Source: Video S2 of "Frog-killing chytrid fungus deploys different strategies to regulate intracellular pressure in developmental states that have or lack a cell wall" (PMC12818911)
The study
The authors ask how this frog-infecting fungus handles intracellular pressure in its two cell types, the zoospore, which has no cell wall, and the sporangium, which has one. They use live imaging, changes in outside osmolarity and inhibitors.

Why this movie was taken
It is the long-term osmotic test on sporangia (strain JEL423, grown for 48 h in 1% tryptone). Cell walls are stained with calcofluor white plus Evans Blue, and the Evans Blue signal is imaged by widefield fluorescence at the middle plane of the cells with a 40x objective; in the frames, stain appears dark on a light background. Three panels: left, medium alone (+media); middle, +300 mM sorbitol; right, +500 mM sorbitol. Sorbitol, a non-metabolizable sugar, makes the medium hyperosmotic. Solutions were added after the first frame (00:00), so the second frame counts as 5 min after treatment. 25 frames, one every 5 min, to 120:00 (min:s). Scale bars 20 µm.

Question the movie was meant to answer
Does the cross-sectional size of sporangia change over two hours in each medium, and if so when and how?

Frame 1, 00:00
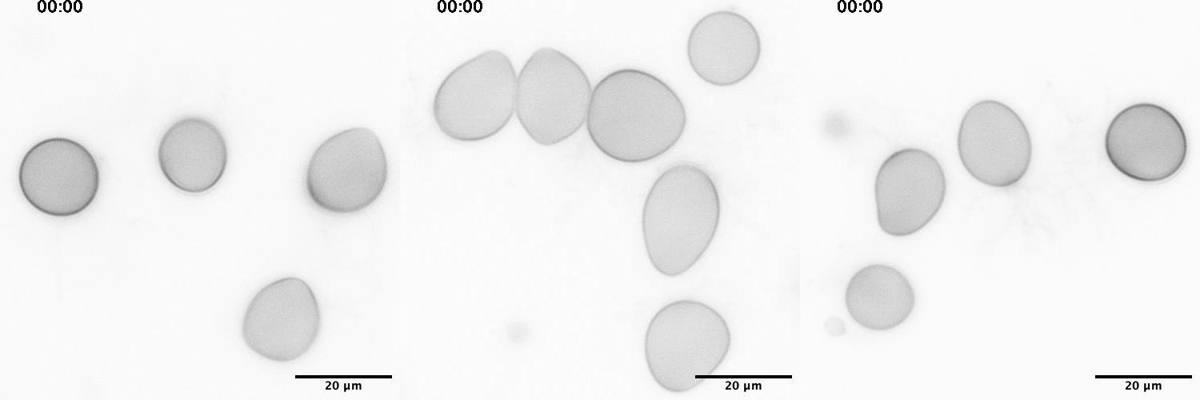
These sporangia are the walled, reproductive stage of the chytrid: each is a single growing compartment that normally enlarges, divides its nuclei, then cleaves its cytoplasm into zoospores for release. In walled fungi generally, cytoplasmic solutes draw water in, and the plasma membrane presses on a chitin-containing wall that stretches until its tension balances this turgor. The stained wall therefore reports how far the cell is inflated, though it shows neither membrane nor pressure directly.

Sorbitol will lower the water potential outside. Water should leave within seconds to minutes, turgor should fall and an elastic wall should recoil. Recovery would require the cells to rebuild their internal osmotic strength, probably by making or importing compatible solutes such as glycerol; medium alone controls for growth and handling.

Before treatment, the sporangia in all three panels look inflated, with mostly smooth, taut, convex walls, round to egg-shaped and roughly 14–23 µm across. One cell in the +500 mM group has a slightly indented flank, and some cells taper, perhaps toward a papilla or rhizoid base. The stain inside the outlines is probably mostly out-of-focus wall above and below. Because starting sizes differ, each sporangium is its own best baseline.

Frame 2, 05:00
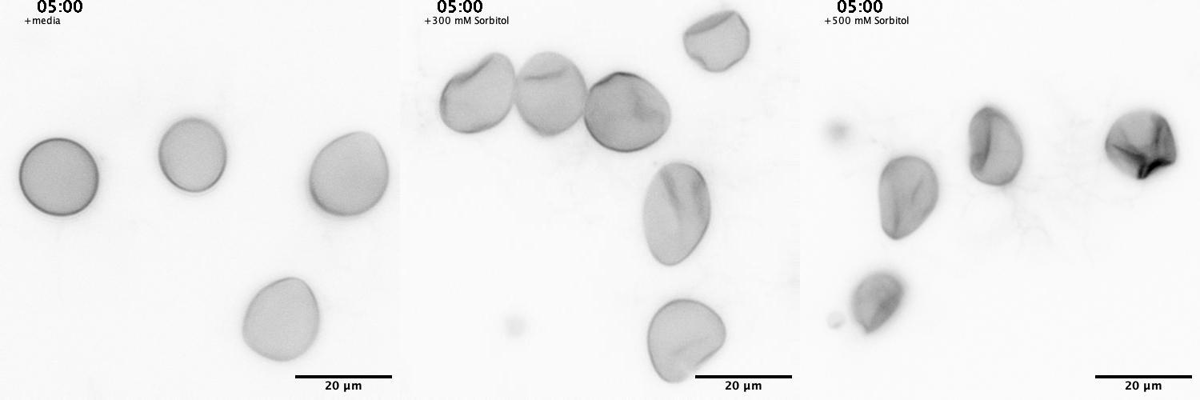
Both sorbitol groups have lost water to the hyperosmotic medium, and their walls have buckled. At 300 mM, all six sporangia have dents or creases and smaller outlines, by roughly 10–25% in area where single cells can be measured. At 500 mM, all four are more distorted and have lost about a fifth to a third of their area, and one once-round cell has collapsed into sharp pleats. The medium-only sporangia stay smooth and at their starting size, so fluid addition alone does not explain this.

Elastic recoil alone would leave a smaller, still convex cell. Folding suggests turgor has fallen to near zero or below, leaving more wall than the shrunken protoplast can hold taut. Because the wall caves in, this resembles cytorrhysis more than classic plasmolysis, where the membrane peels from a standing wall. The membrane is unlabelled here. In this study's shorter two-label movie, a second, membrane-like label mostly follows the wall into its dents at 500 mM, yet at 300 mM the walls shrink while staying round and in one cell that label pulls away locally, so some detachment is possible here too. Dark creases are probably stacked or edge-on wall rather than new deposition. The collapse falls within one sampling interval here; in the shorter movie, shrinkage is mostly complete about a minute after it starts.

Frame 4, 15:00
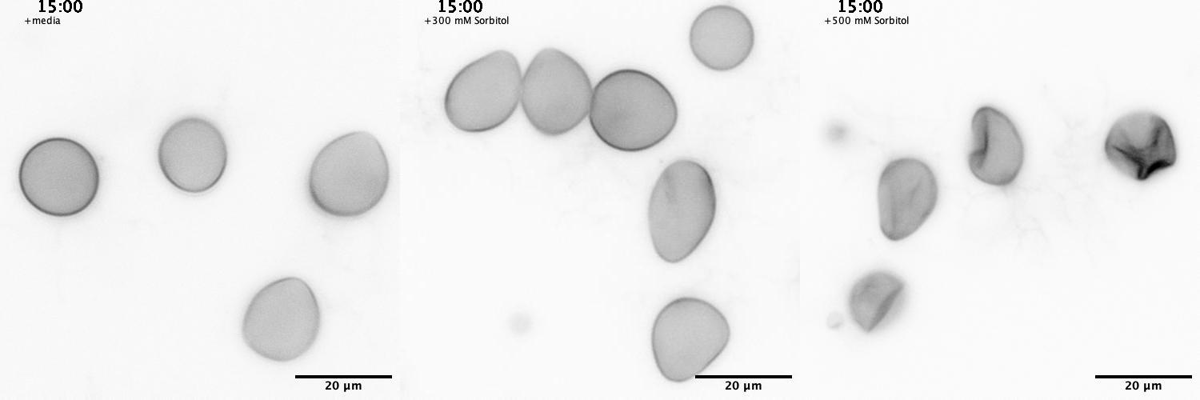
At 300 mM, the sporangia are taking water back up and pushing their walls out again, though presumably still in sorbitol. The touching trio has lost most of its creases by 10:00. The small isolated sporangium is still dented then but round by 15:00, while the elongated one keeps a fading fold and the lowest a slightly flattened flank. Unfolding shows regained volume; smooth convex walls suggest that turgor is returning, but not that it is fully restored.

Water re-entry implies that internal osmotic strength has risen, probably through synthesis or import of compatible solutes. Sorbitol leaking in, or local dilution of the medium, could also contribute. The staggered timing suggests each cell adjusts on its own, and the last dents may pop out once a pressure threshold is passed.

At 500 mM, all four sporangia remain folded, and one has developed a sharper crease. They may need more solute and time, or be damaged. Medium-only cells hold steady.

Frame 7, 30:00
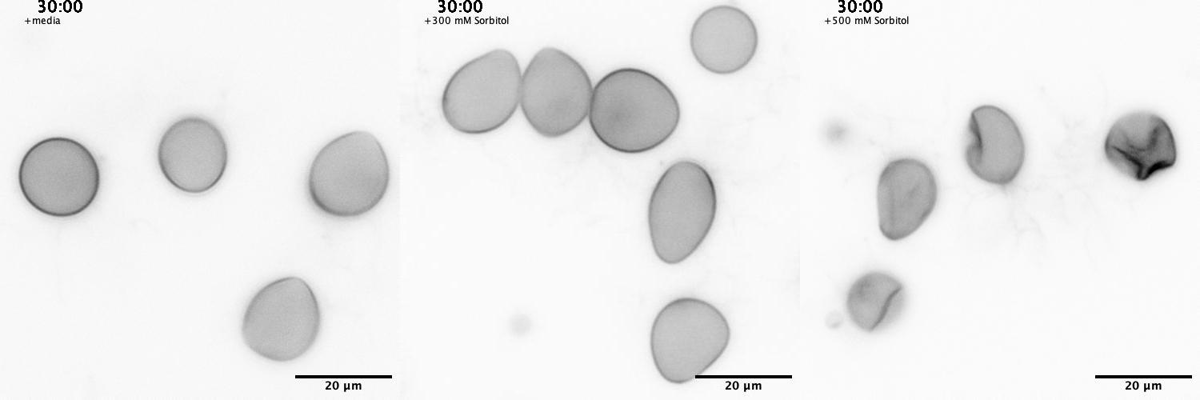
The 300 mM sporangia have moved from unfolding their walls to stretching them. The elongated cell loses its last fold by 20:00, leaving all six smooth. They then enlarge slightly, most clearly the small isolated one, by roughly 5% in diameter. A smooth, closed wall can gain area only by stretching or growing, so this is better evidence of returning turgor than unfolding was. Medium-only sporangia barely change, which favours elastic re-stretching over ordinary growth. The slower gain is expected: a taut wall resists, whereas a buckled one gives way easily. Continued solute accumulation probably drives it, though sorbitol entry is not excluded.

At 500 mM, all four remain buckled, but some are probably regaining a little water. The kidney-shaped cell is slightly fuller, its long groove shrinking toward a notch, and the lowest cell's broad fold has narrowed to a crease. The pleated cell is almost unchanged. These small shifts hint at slow adjustment rather than uniform irreversible damage; the larger deficit may simply take longer to offset.

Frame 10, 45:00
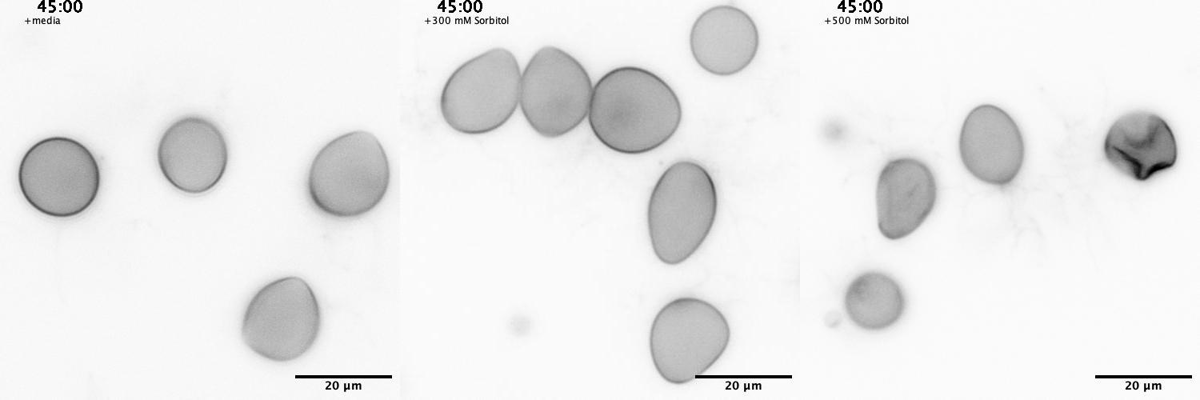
Two of the four sporangia at 500 mM have now taken up enough water to push their walls back out, so the severe collapse was reversible in these cells. The kidney-shaped cell's notch is shallow by 35:00 and gone by 40:00, leaving a smooth egg shape. The lowest cell's crease shortens by 40:00 and has disappeared by 45:00. Their outlines fill gradually through this interval, the egg-shaped cell from about 76% to 83% of its starting area, so water returns steadily even though the folds themselves vanish within one or two frames. A buckled wall that pops outward once internal pressure passes a threshold would give this combination.

Unfolding comes about 20–35 minutes later than at 300 mM, which fits a larger osmotic deficit offset by gradual solute accumulation, though slow sorbitol entry could also cause a delay. The neighbouring flat-sided cell hardly changes, so dilution of the shared medium alone is an unlikely explanation. The pleated cell keeps its deep creases but its outline widens by a few percent in area, so it is probably refilling too, only more slowly. Folding geometry, wall stiffness or cell health may differ.

The 300 mM cells stay smooth and gain at most another 1–2% in diameter, suggesting that they are nearing a plateau. Medium-only cells change by less than 1% in area.

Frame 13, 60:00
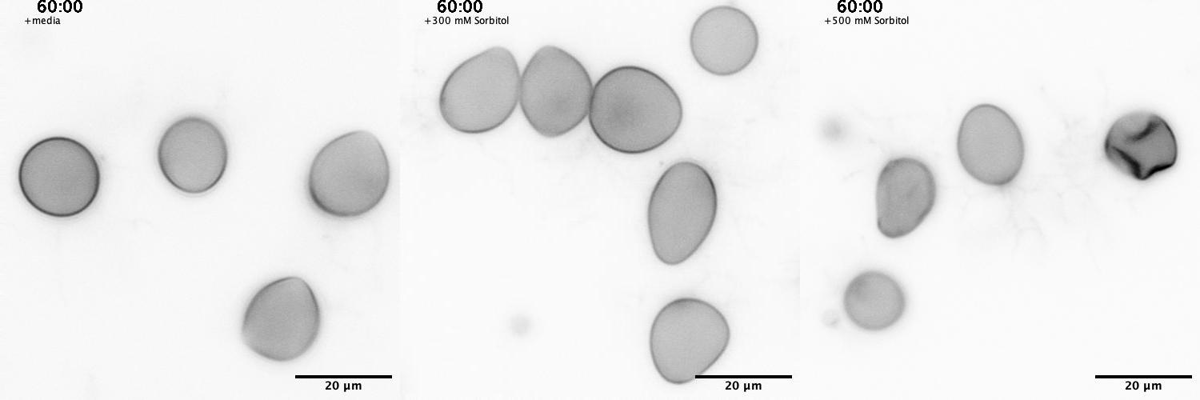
The two sporangia that unfolded at 500 mM now appear to be stretching their walls, repeating at a later time the two-step recovery seen at 300 mM. The egg-shaped cell and the small round one below it stay smooth and broaden by about 3% in diameter. Since no folds remain to open, this gain suggests that solute content is still rising and turgor is building against the wall, though sorbitol entry remains possible.

The other two 500 mM cells lag. The flat-sided sporangium keeps its flattened flank and a faint surface crease, and its outline does not grow. The pleated cell is still refilling slowly: its central fold draws back toward the upper edge by 50:00, clearing a smooth area of wall, and its outline gains about 4–5% in area. The creases that remain look sharper, probably because the folding is now concentrated in fewer places. Persistent deep folds suggest that its turgor is still close to zero.

At 300 mM, the sporangia hardly enlarge further, consistent with a near balance between turgor and wall tension. Medium-only cells gain under 1% in area in this interval. Three of the four have grown by about 2–4% in area since the start, so ordinary growth is slow and steady and explains only a small part of the gain in the two unfolded cells.

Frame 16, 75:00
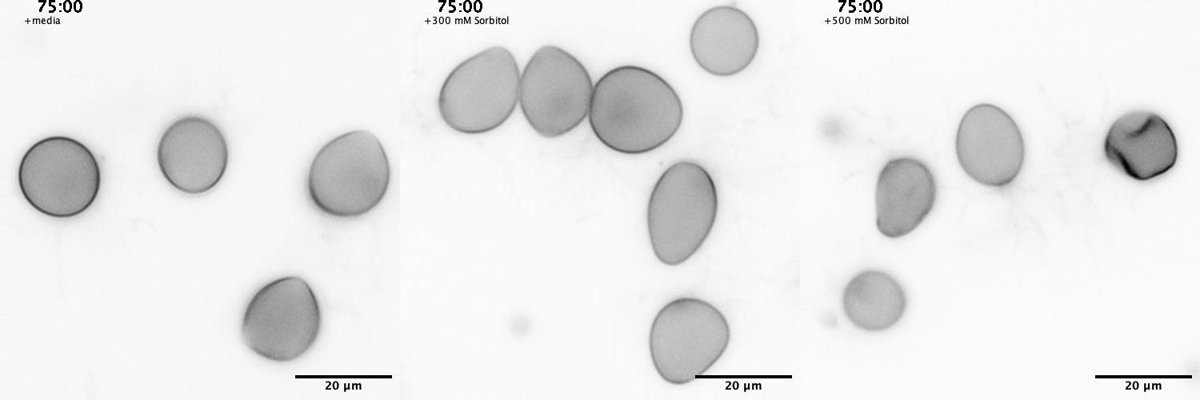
The most collapsed sporangium at 500 mM is visibly unfolding as it takes water back up, well behind its neighbours. The inward notch along its lower edge is shallower by 65:00, almost straight by 70:00 and opened into a blunt corner by 75:00, while deep creases remain at its upper edge and on the flank facing the egg-shaped cell. Its outline gains another 5% or so in area, so volume is returning and the cell is unlikely to be irreversibly damaged. Sharp pleats probably resist opening and give way one at a time as internal solutes accumulate, though slow sorbitol entry could do the same.

The flat-sided sporangium does not widen, and the two unfolded cells gain only 1–2% in diameter, so their stretching is slowing. At 300 mM the sporangia nearly hold their size, consistent with a balance between turgor and wall tension, and the medium-only cells continue to grow by no more than about 1% in area. The two-tipped medium-only sporangium is now accumulating stain faster than its neighbours, which could mean more dye binding to its wall or dye entering the cell; the outline cannot tell which.

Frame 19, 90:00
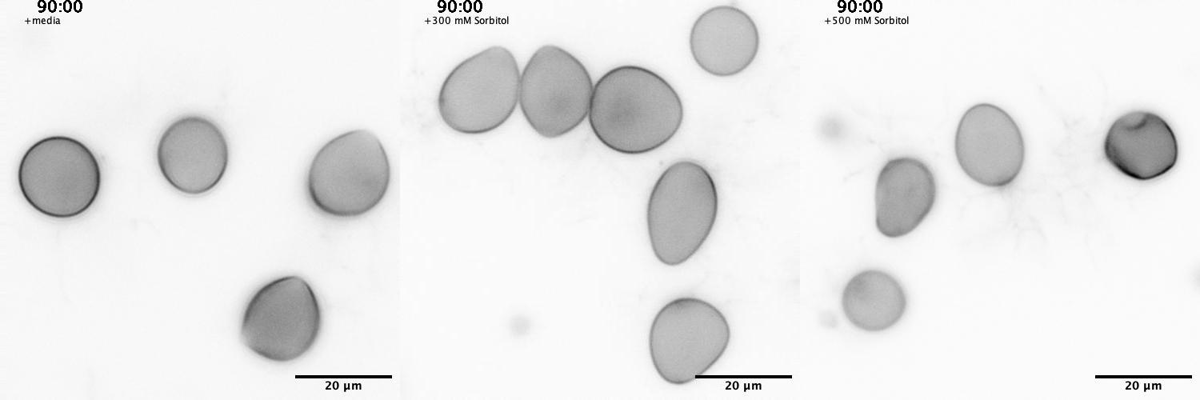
The most collapsed sporangium at 500 mM keeps refilling, and its folds are opening one after another. The deep crease on the flank facing the egg-shaped cell is narrower at 80:00 and has largely flattened by 85:00, leaving a rounded flank with a densely stained rim. By 90:00 the main remaining fold is a dimple at the upper edge. This sequence supports the idea that individual pleats resist and then yield as water returns, probably driven by continued solute accumulation. While the dimple persists, turgor is probably still low, because a well-pressurized wall should push it out.

The flat-sided neighbour keeps its flank, though its surface crease looks fainter. This is the cell whose flank was already nearly straight before treatment, so the straightness is partly its own shape. Its deficit is nevertheless real: its outline is still about a fifth smaller in area than at the start and has hardly changed since 5 min. Fading creases on its surface could mean that it is filling slightly in depth rather than in outline.

The other two 500 mM cells gain only about half a percent in diameter, and all six at 300 mM about that or less. The medium-only cells grow at a similar pace, so any remaining turgor-driven stretching cannot be told from ordinary growth.

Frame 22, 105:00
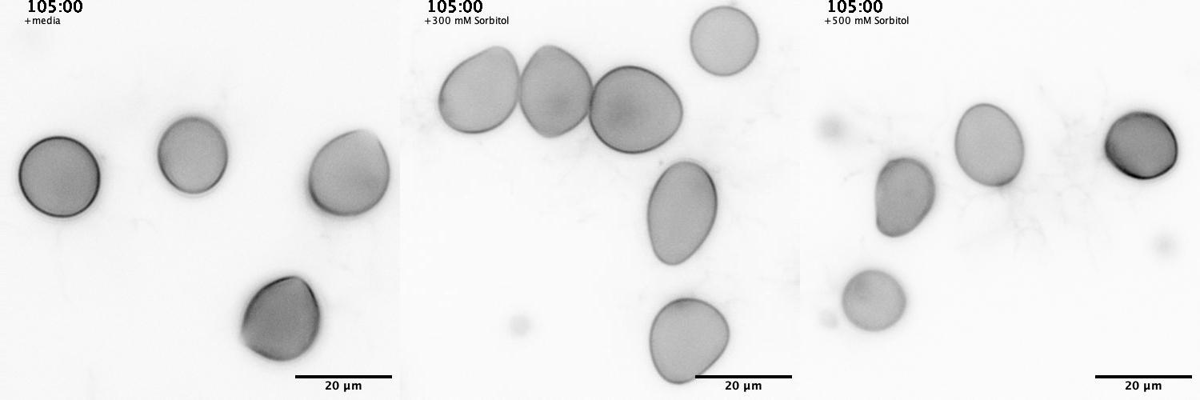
The most collapsed sporangium at 500 mM has now opened its last large fold, so even its severe buckling was reversible. The dimple on its upper edge, still deep at 90:00, has gone by 95:00. The wall there is convex, and over the next 10 minutes the somewhat angular outline looks slightly rounder and widens by less than 1%. A sudden end to a long-lived dimple fits snap-out of a buckled wall once returning water, probably drawn by accumulated solutes, raises internal pressure past a threshold. Turgor has probably begun to return, but clear stretching beyond the unfolded shape is not yet visible. The dark patches left on its rim may be wall that is still slightly folded or seen edge-on.

The flat-sided neighbour keeps its straight flank, although its surface crease is fainter, so any further water gain is small. The other 500 mM cells and the 300 mM cells change by less than about 1% in diameter, no more than the medium-only controls, which keep growing slowly. This is consistent with a maintained balance between turgor and wall tension.

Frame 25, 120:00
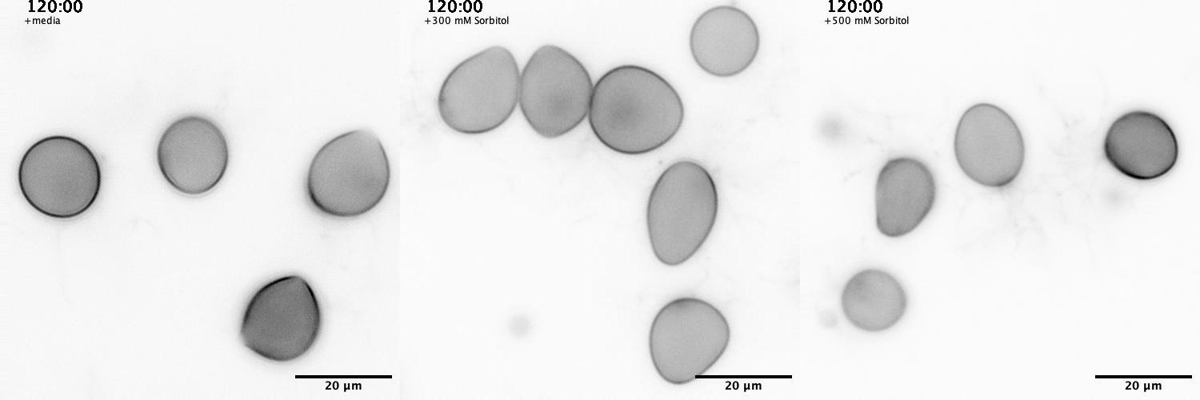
The sporangia have settled close to a steady state: over the last 15 minutes all change by less than about 1% in diameter. At 500 mM, the formerly pleated cell holds its refilled, convex shape with no renewed buckling, so its regained volume is stable, but it shows no clear stretching beyond that. The flat-sided neighbour has lost its surface creases, yet its outline remains about a fifth smaller in area than at the start, so its recovery is incomplete or uncertain. The two-tipped medium-only sporangium keeps darkening, its interior signal now about three times its starting value against less than twice in the other controls. A steady rise of this kind fits extra dye binding or dye entry better than a focus shift. Its tips stay paler than the adjoining wall, as does the tip of a tapered neighbour; they may be discharge papillae with a different wall, which is a guess.

Over two hours, the controls stay smooth and mostly grow slowly, by about 2–4% in diameter in three cells and about 1% in the two-tipped one. Sorbitol instead causes collapse within 5 minutes, followed by unfolding by about 20 minutes at 300 mM and at about 40–95 minutes in three of four cells at 500 mM. This dose-dependent delay fits active solute accumulation restoring turgor. Outline alone cannot show how much pressure returned, identify the solute or exclude sorbitol entry.

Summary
A sporangium is a walled compartment inflated by turgor: solutes draw water in, and the wall stretches until its tension balances the pressure. Medium-only sporangia stayed smooth and mostly grew slowly, by about 2–4% in diameter over two hours in three of four cells. Within 5 min of sorbitol addition, treated sporangia lost water, and their walls shrank and buckled, so turgor had probably fallen to near zero.

At 300 mM, all six unfolded by 20 min, stretched slightly until about 30–45 min, then changed no faster than the controls. At 500 mM, all four stayed folded for the first 30 min, although two were already refilling. Those two became smooth at 40–45 min and went on widening at a falling rate, mostly before 75 min. The most collapsed cell refilled slowly and opened its folds one by one from 65 to 95 min. A flat-sided cell lost its surface creases but hardly widened. By 120 min sizes were nearly stable, mostly somewhat below their starting values.

Gradual accumulation of compatible solutes would explain the delayed, dose-dependent recovery; budding yeast shrinks and then regains volume this way, using glycerol (PMC3677637). Sorbitol entry is not excluded, and neither solutes nor pressure were measured.

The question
Yes, clearly for the direction and timing of size change. In medium alone, cross-sectional area rises slowly, by about 7% in two cells, 4% in a third and up to 3% in the last (00:00 against 120:00). Both sorbitol doses shrink sporangia by 05:00, followed by partial recovery. At 300 mM, the 15:00 and 60:00 frames show early unfolding and slight re-expansion; final diameters are roughly 5–8% below the start in cells I could compare. At 500 mM, cells are still folded at 15:00, two are smooth by 60:00 and a third is refilled by 120:00. The egg-shaped one ends about 4% below its starting diameter, the small round one about 4–9% (its edge is out of focus), and the third about 11–13%; the flat-sided cell keeps an area about a fifth smaller. The movie answers only partly how recovery works, and few cells are shown. Folded outlines also make area an imperfect measure of volume.

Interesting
1. The most heavily stained 500 mM sporangium folded most sharply and was the last to unfold. A thicker or stiffer wall, or a later developmental stage, might resist unfolding. Confidence is low, with one cell. Test: correlate wall thickness (electron microscopy) and stiffness (atomic force microscopy) with recovery time in many staged sporangia.

2. Recovered sporangia level off below their starting size while most controls grow, so the true shortfall is larger than the comparison with 00:00 suggests. They may restore only part of their turgor, pause growth, or regulate pressure while the wall becomes stiffer or remodels. Confidence is high for the smaller size, low for the cause. Test: measure turgor and internal glycerol over time, then return cells to plain medium.

3. The lowest medium-only sporangium takes up stain throughout, faster after about 60:00, reaching about three times its starting signal against less than twice in the other controls. Its tips stay pale, as does the tip of a tapered neighbour. The tips might be discharge papillae, which another chytrid forms while its zoospores are being cellularized (PMC7213984); the darkening might be increased wall binding or Evans Blue entering a damaged cell. Confidence is high for the darkening, low for its meaning. Test: z-stacks, a separate viability dye, and following cells to zoospore release.

